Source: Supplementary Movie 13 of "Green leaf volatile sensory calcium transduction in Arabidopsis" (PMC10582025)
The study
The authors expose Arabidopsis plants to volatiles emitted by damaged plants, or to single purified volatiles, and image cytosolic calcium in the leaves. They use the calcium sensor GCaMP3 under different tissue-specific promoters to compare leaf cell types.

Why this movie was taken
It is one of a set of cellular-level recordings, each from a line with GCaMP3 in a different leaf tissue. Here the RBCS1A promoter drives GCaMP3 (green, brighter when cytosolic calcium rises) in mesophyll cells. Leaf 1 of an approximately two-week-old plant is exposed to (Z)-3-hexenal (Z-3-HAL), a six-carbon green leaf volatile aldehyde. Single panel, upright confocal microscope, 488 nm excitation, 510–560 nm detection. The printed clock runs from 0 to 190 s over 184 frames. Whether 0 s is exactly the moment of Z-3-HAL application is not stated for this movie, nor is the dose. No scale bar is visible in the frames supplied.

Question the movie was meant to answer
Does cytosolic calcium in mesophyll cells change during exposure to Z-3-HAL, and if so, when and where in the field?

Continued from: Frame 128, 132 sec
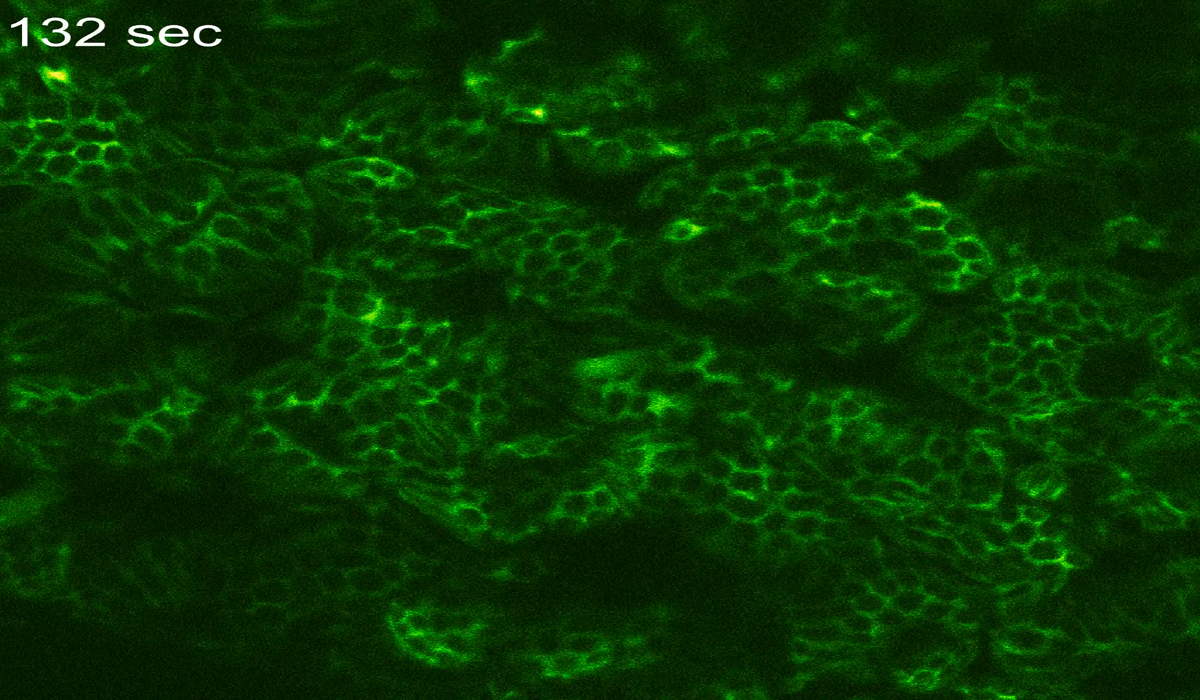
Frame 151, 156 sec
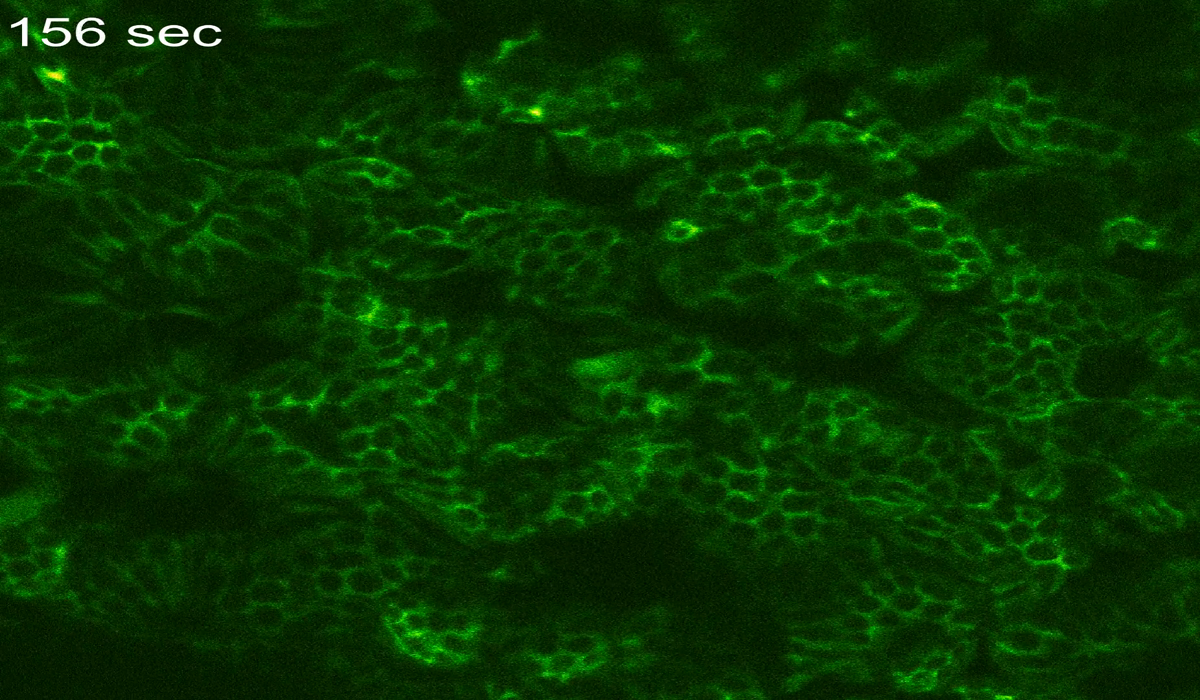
The calcium response finishes recruiting mesophyll and passes into slow, staggered recovery. The far upper-right corner is the last to join: chloroplast outlines and a small patch near the margin brighten gradually and in place, and level off near 150 seconds. Cells along the upper edge and the top of the arched group reach their peak near 144.

Elsewhere GCaMP3 declines gradually, in the central band, the upper-left cells, slightly in the large mesh at right and along the right side of the arched group, which had only just peaked. Chloroplast outlines remain recognisable as they dim, so clearance probably now exceeds calcium supply there too. The decline is much slower than the rise, and the cytosol stays well above its early level in many cells, perhaps because Z-3-HAL persists and keeps some entry going.

Among the early responders, the two patches near the lower edge rise a little further and then hold, and the margin mesh and a row of chloroplast outlines at lower left become gradually clearer from about 140 seconds. This extends the hint of a second calcium rise in cells that fired first, but rims sharpen as well, so refocusing cannot be excluded. Short stretches of thin winding cell edge appear at left and right, a sign that the section is again reaching a different depth.

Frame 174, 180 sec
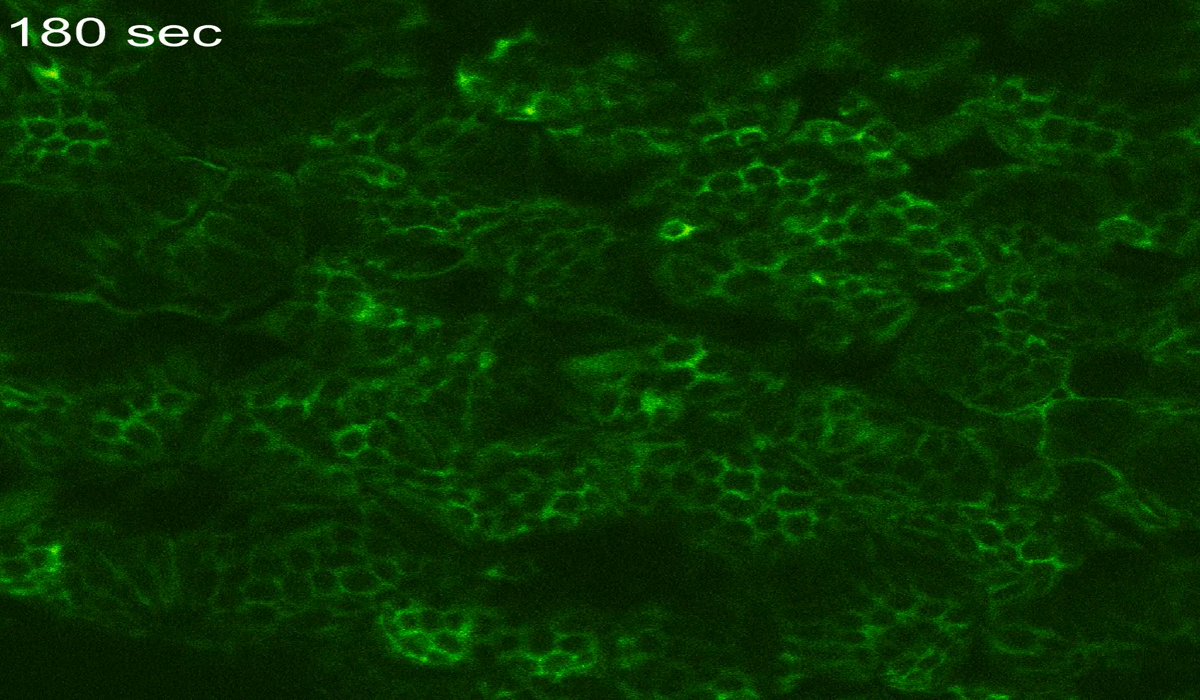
The mesophyll continues its slow recovery, and no new calcium front appears. GCaMP3 fades gradually in the central meshes, the upper-left branching cytosol and the large mesh at right, with many chloroplast outlines still traceable. Clearance therefore probably keeps exceeding calcium supply. The arched group remains among the clearest, and the far upper-right corner, recruited last, almost holds its level, so the late responders keep their calcium raised for tens of seconds as the earlier ones did.

The optical section is shifting too, so part of the dimming is not calcium. The thin winding cell edges at left and right, with few chloroplast outlines beside them, lengthen and join into branching junctions. They are probably thin peripheral cytosol of mesophyll cells: at right, one edge follows the outline of a cell that carried a chloroplast mesh. Epidermal cells are less likely, since another reporter driven by the RBCS1A promoter was not detectable in the leaf epidermis (PMC9412105), but weak expression there cannot be ruled out.

Near the lower edge, chloroplast outlines sharpen, and the cells that brightened for a second time neither climb much further nor fall back clearly. Holding the gain fits a second, lasting calcium rise, but refocusing fits as well.

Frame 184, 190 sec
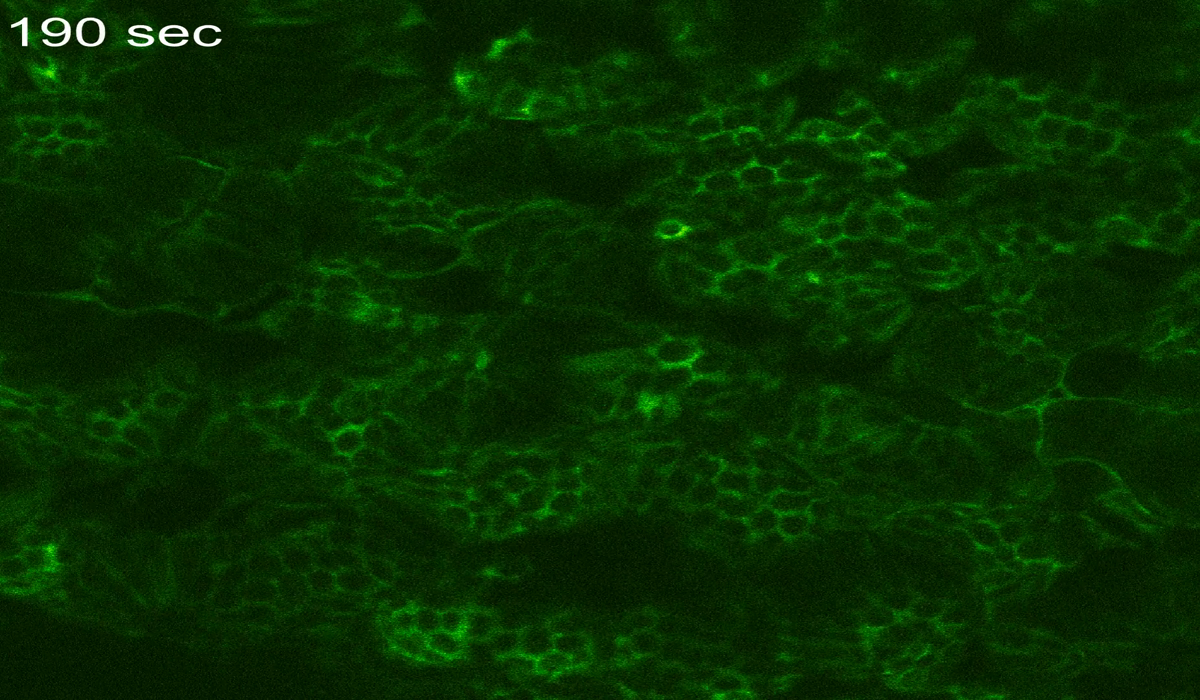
The mesophyll keeps recovering slowly, and no new calcium front starts before the recording ends. GCaMP3 fades a little further in the upper-left honeycomb, the central meshes and also the late-activated arched group, where chloroplast outlines dim largely in place. Clearance therefore probably still slightly exceeds calcium supply, even in these late responders. Thin winding cell edges persist, and a few rims sharpen near the lower edge and right margin as others blur, so continuing focus drift accounts for some of the change.

Across the movie, mesophyll calcium rises from about 28 to 31 seconds at the lower margin, advances unevenly to most of the upper tissue by about 130 and to its far right corner by about 150, and then declines cell group by cell group. A few early responders near the lower edge brighten again from about 100 seconds and stay bright, perhaps a second rise. Many cells still look brighter than at the start, so recovery seems incomplete, although the drift weakens that comparison. The sequence fits a response to Z-3-HAL, but the movie alone cannot separate vapour spread, differing sensitivity and cell-to-cell relay, nor measure the delay from application.

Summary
Mesophyll cells keep resting cytosolic calcium low, so opening channels in the plasma membrane or vacuole membrane can raise it quickly, and pumps and exchangers then clear it. Here GCaMP3 reports that calcium from the thin cytosol around the chloroplasts. The cells stay near rest until about 28 to 31 seconds, when calcium rises at the lower margin of the field. By 57 seconds separate groups on the left and right are active, and by 83 seconds they form a nearly continuous band across the middle, while the earliest responders already fade. The upper-left mesophyll joins by about 96 seconds, most of the upper right between 113 and 132, and the far upper-right corner last, levelling off near 150. Calcium then declines slowly, group by group, and recovery looks incomplete at 190 seconds. Each region therefore probably makes its own transient, timed by when the stimulus reaches it. Z-3-HAL spreading through air spaces, differing sensitivity and cell-to-cell relay could all shape the sequence.

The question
Yes, mesophyll cytosolic calcium rises during the recording, from about 28 to 31 seconds at the lower margin to most of the upper tissue by about 130. The movie answers when and where clearly at the level of regions. The 0 and 57 second frames show rest and local onset, 83 the central band and 132 the upper response; many outlines brighten in place, which supports calcium over refocusing. It answers only partly whether Z-3-HAL is the cause, because it contains no solvent or air control and the application time is unstated. Focus drift also prevents reliable single-cell amplitudes and makes the incomplete recovery at 190 seconds less certain.

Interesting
First, the front advances in one direction, in patches, and slowly: it passes about one chloroplast spacing every 4 seconds, roughly 1 to 2 µm per second if a chloroplast is about 5 µm across. Local calcium waves around a leaf wound start at about 7.5 µm per second (PMC9586480), and free gas diffusion over this distance should take well under a second. A vapour-driven front would therefore probably have to be held back by uptake into wet walls and cells, or by waiting for a threshold dose. In the paper's whole-leaf mesophyll movie the rise starts near the tip facing the source and reaches the blade base about 100 seconds later, also in patches, which fits an odour-set direction. I am confident of the order, not its cause. Moving the odour source should redirect a vapour-driven front; blocking glutamate-receptor-like channels or plasmodesmata would test relay.

Second, calcium rises over several to tens of seconds, some cells stay high while neighbours decay, and two early patches near the lower edge brighten again from about 100 seconds to well over half of their first rise. This could mean sustained or renewed entry set by local dose, or differing clearance. I am fairly sure of the staggering, less of the second rise, because refocusing contributes. Brief pulses of Z-3-HAL with a ratiometric sensor and focus tracking would separate these.

Third, thin winding edges with branching junctions appear from about 145 seconds, clearest at 190. They are probably thin peripheral cytosol of mesophyll cells cut at a new depth; they also recall epidermal pavement cells, but another RBCS1A-driven reporter was undetectable in epidermis (PMC9412105). The leaf moved, perhaps through turgor change. The shift is likely; the cell identity and cause are guesses. Z-stacks with an epidermal marker, and a solvent control for movement, would test both.

